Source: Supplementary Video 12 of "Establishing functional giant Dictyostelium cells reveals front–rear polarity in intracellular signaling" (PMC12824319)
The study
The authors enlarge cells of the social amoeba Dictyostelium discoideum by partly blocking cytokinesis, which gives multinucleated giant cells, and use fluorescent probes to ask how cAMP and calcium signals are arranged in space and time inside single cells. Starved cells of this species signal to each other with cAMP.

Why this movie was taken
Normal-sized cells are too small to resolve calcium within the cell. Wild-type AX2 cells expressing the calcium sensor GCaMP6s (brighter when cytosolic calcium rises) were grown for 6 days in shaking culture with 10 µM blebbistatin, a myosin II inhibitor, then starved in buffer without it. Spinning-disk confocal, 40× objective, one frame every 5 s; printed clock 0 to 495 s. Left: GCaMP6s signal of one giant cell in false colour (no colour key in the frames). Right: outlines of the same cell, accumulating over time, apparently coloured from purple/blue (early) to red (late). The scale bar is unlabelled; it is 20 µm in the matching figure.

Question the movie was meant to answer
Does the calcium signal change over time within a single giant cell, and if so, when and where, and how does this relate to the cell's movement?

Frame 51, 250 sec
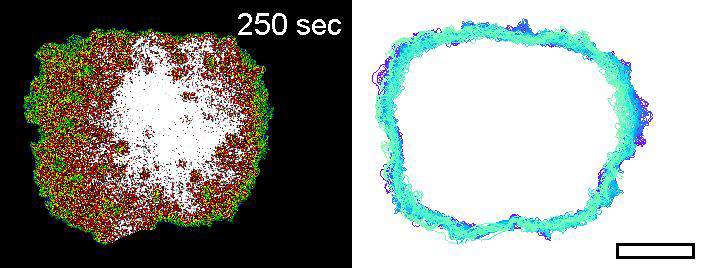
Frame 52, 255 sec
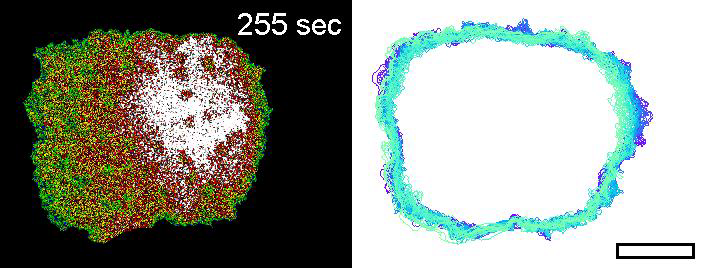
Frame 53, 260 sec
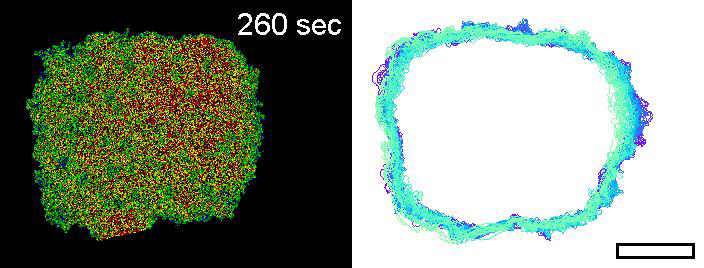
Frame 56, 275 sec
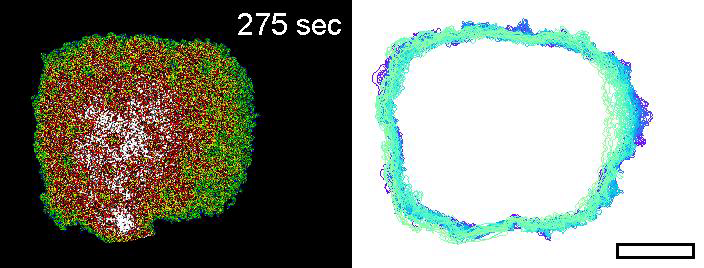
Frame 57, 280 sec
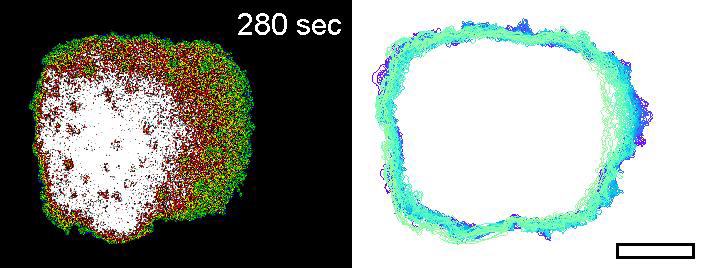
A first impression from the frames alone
The second calcium rise largely avoids the territory the first wave left last, and recovers in the opposite direction. Seen: the first wave clears from the near side toward the far half. About 40 s after the first onset, the second rise fills the near half and only partly enters the far half along the concave side; the upper far quadrant never reaches the strong level. The second rise then clears toward the near margin and lobe. Inference: cytoplasm excited late is still partly refractory, so the first wave's history shapes the second. Lower far-side excitability or a source closer to the near side could give the same map.

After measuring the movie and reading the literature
Second calcium burst fills the opposite cell half
In one giant amoeba the first calcium burst lingers longest in the rear half and the second, about 40 seconds later, is strongest in the front half and fades toward the front edge; the paper already plots this, and these movies cannot show whether the first burst causes it.

First, what could not be tested. Whether the first calcium rise causes the gap in the second needs paired cAMP pulses at varied intervals and directions. No such data exist here. The one statistical substitute, a local relation after removing position, came out against it in both cells tried.

What is seen. One giant Dictyostelium cell fires calcium twice within a minute. The first rise starts near the centre at about 235 s, is strongest in the half that becomes the rear, and clears from front to rear. The second starts about 40 s later, fills the front half and clears toward the front margin and lower lobe. The upper rear quadrant reaches the strong level over 87% of its area in the first rise and 26% in the second; the lower front over 47% and then 100%. Resting signal is similar everywhere, so focus and bleaching are poor explanations; the white display ceiling compresses amplitudes but cannot swap the halves.

Does history shape the second rise? Later clearing predicts a weaker second rise in 2 of 2 cells with a clear front-rear pair (rho -0.65 and -0.66). Yet both maps are smooth gradients. Removing a linear position trend leaves nothing (+0.02, -0.05), and turning one map by 30 degrees fits as well. First amplitude relates positively to second amplitude once position is removed (+0.32, +0.23), the reverse of depletion. In Video 2, 0 of 4 pairs in two cells show avoidance, and one cell re-fires over the same territory about 25 s later, though those data are coarse and partly saturated. The far half was not resolvably excited late: differences are under one frame and change sign with the method. It was excited for longer.

The alternative is a front-biased late phase. The second rise is front-strong in 2 of 2 measured cells and by eye in Supplementary Fig. 14. In Video 13, one cell, the actin band passes between the two rises and second onset follows local clearing by about 10 s, which suits either account. Front is defined by later movement, so polarity may be a result. Reversed recovery does not repeat in Video 13.

The source paper already plots the finding: Fig. 6f has opposite front and rear peaks, Fig. 6g,h the recovery maps, and the text describes two directional phases. What I read does not mention refractoriness. Refractory calcium release is a known general idea (PMC3429053).

Verdict: observation confirmed in one cell and already published there; cause undetermined.

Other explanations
1. First-wave history (refractoriness or store depletion), about 30%. For: negative correlation in 2 of 2 cells with a clear front-rear pair; far half responded more strongly first and more weakly second; in Video 13 second onset follows local clearing (slope 1.00, lag 10.2 s, IQR 8.6-12.5; slope 0.72 where the second rise is strong); first onset is also slightly later where the second is weak (rho -0.24 Video 12, -0.35 Video 13). Against: no negative local relation survives removal of position; in Video 12 it turns slightly positive with a quadratic trend (+0.19), and first amplitude and area relate positively to second amplitude (+0.32, +0.33; Video 13 +0.23, +0.16), the reverse of depletion, though the display ceiling could add to this. In Video 12 second onset is spread over only about 7 s and, if anything, earlier where clearing was late (rho -0.27). In Video 2, 0 of 4 pairs show it; c20 re-fires about 25 s later over its first territory, c24a has A2~A1 +0.80 (+0.69 unsaturated).
2. Second source nearer the front or lobe, about 12%. For: brightest pixels at frames 55-57 centre at x 91-111, y 164-174, cell centre about 141, 132, and a spot lights in the lobe at frame 56. Against: own-half-maximum onset has no x gradient (-0.2 s per 100 px); the paper's grid puts onset earliest toward the rear.
3. Mixture or other cause, about 9%.
4. Permanently low far-side excitability: about 2%, contradicted by the strong first response there.
5. Display ceiling, thickness, focus or retraction artefact: about 2%; the ceiling compresses but cannot reverse quadrant ranking, and resting level is similar.

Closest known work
Nearest: PMC12824319 (source, opened). Same cell, same opposite front/rear amplitudes and same recovery directions. Left as new: only the reading that first-wave history sets the second map, which is untested.
PMC555953 (opened by keyword): two light-scattering peaks after cAMP in cell suspensions, and a link between cAMP and calcium fluxes; no map inside a cell.
PMC3429053 (opened by keyword): modelled calcium waves in atrial myocytes with an explicit refractory time; same principle, different cell, model only.
PMC13696953 (opened; no passage matched refractory, second peak, biphasic, adaptation): abstract reports one calcium transient peaking near 12 s.
PMC9300675 (opened; only an irrelevant match): population calcium waves depending on cAMP relay.
Not opened, abstracts only: PMC555532 (iplA mutant), PMC2851664 and PMC3669376 (actin waves), PMC11184134 (excitable networks).

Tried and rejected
- Pixel correlation as proof of refractoriness: removed by a linear position trend; rotating one map by 30 degrees gives an equal or stronger value (-0.69 Video 12, -0.78 Video 13), because both maps are smooth gradients.
- "Excited late" as the cause in Video 12: onset differences are under one frame and change sign with the method.
- Reversed recovery as a rule: Video 13 second clearing has x gradient +1.2 s per 100 px; Supplementary Fig. 13b agrees.
- Video 2 as a larger sample: only c20 (3 pairs) and c24a (1 pair) were usable; c20e3's second rise is near noise (median 9), c20e1 and c24a are mostly saturated, and luminance stands in for the colour scale.
- Simple actin exclusion in Video 13: weak, wrong sign.
- Unexplained: in Video 12 resting level predicts second amplitude negatively after a quadratic position trend (-0.54), perhaps baseline subtraction under a display ceiling. It warns that fine residual correlations here are unsafe in either direction.
- The Video 13 mask of a check included some neighbouring cell pixels; a check cut these off and the correlation stayed -0.66.

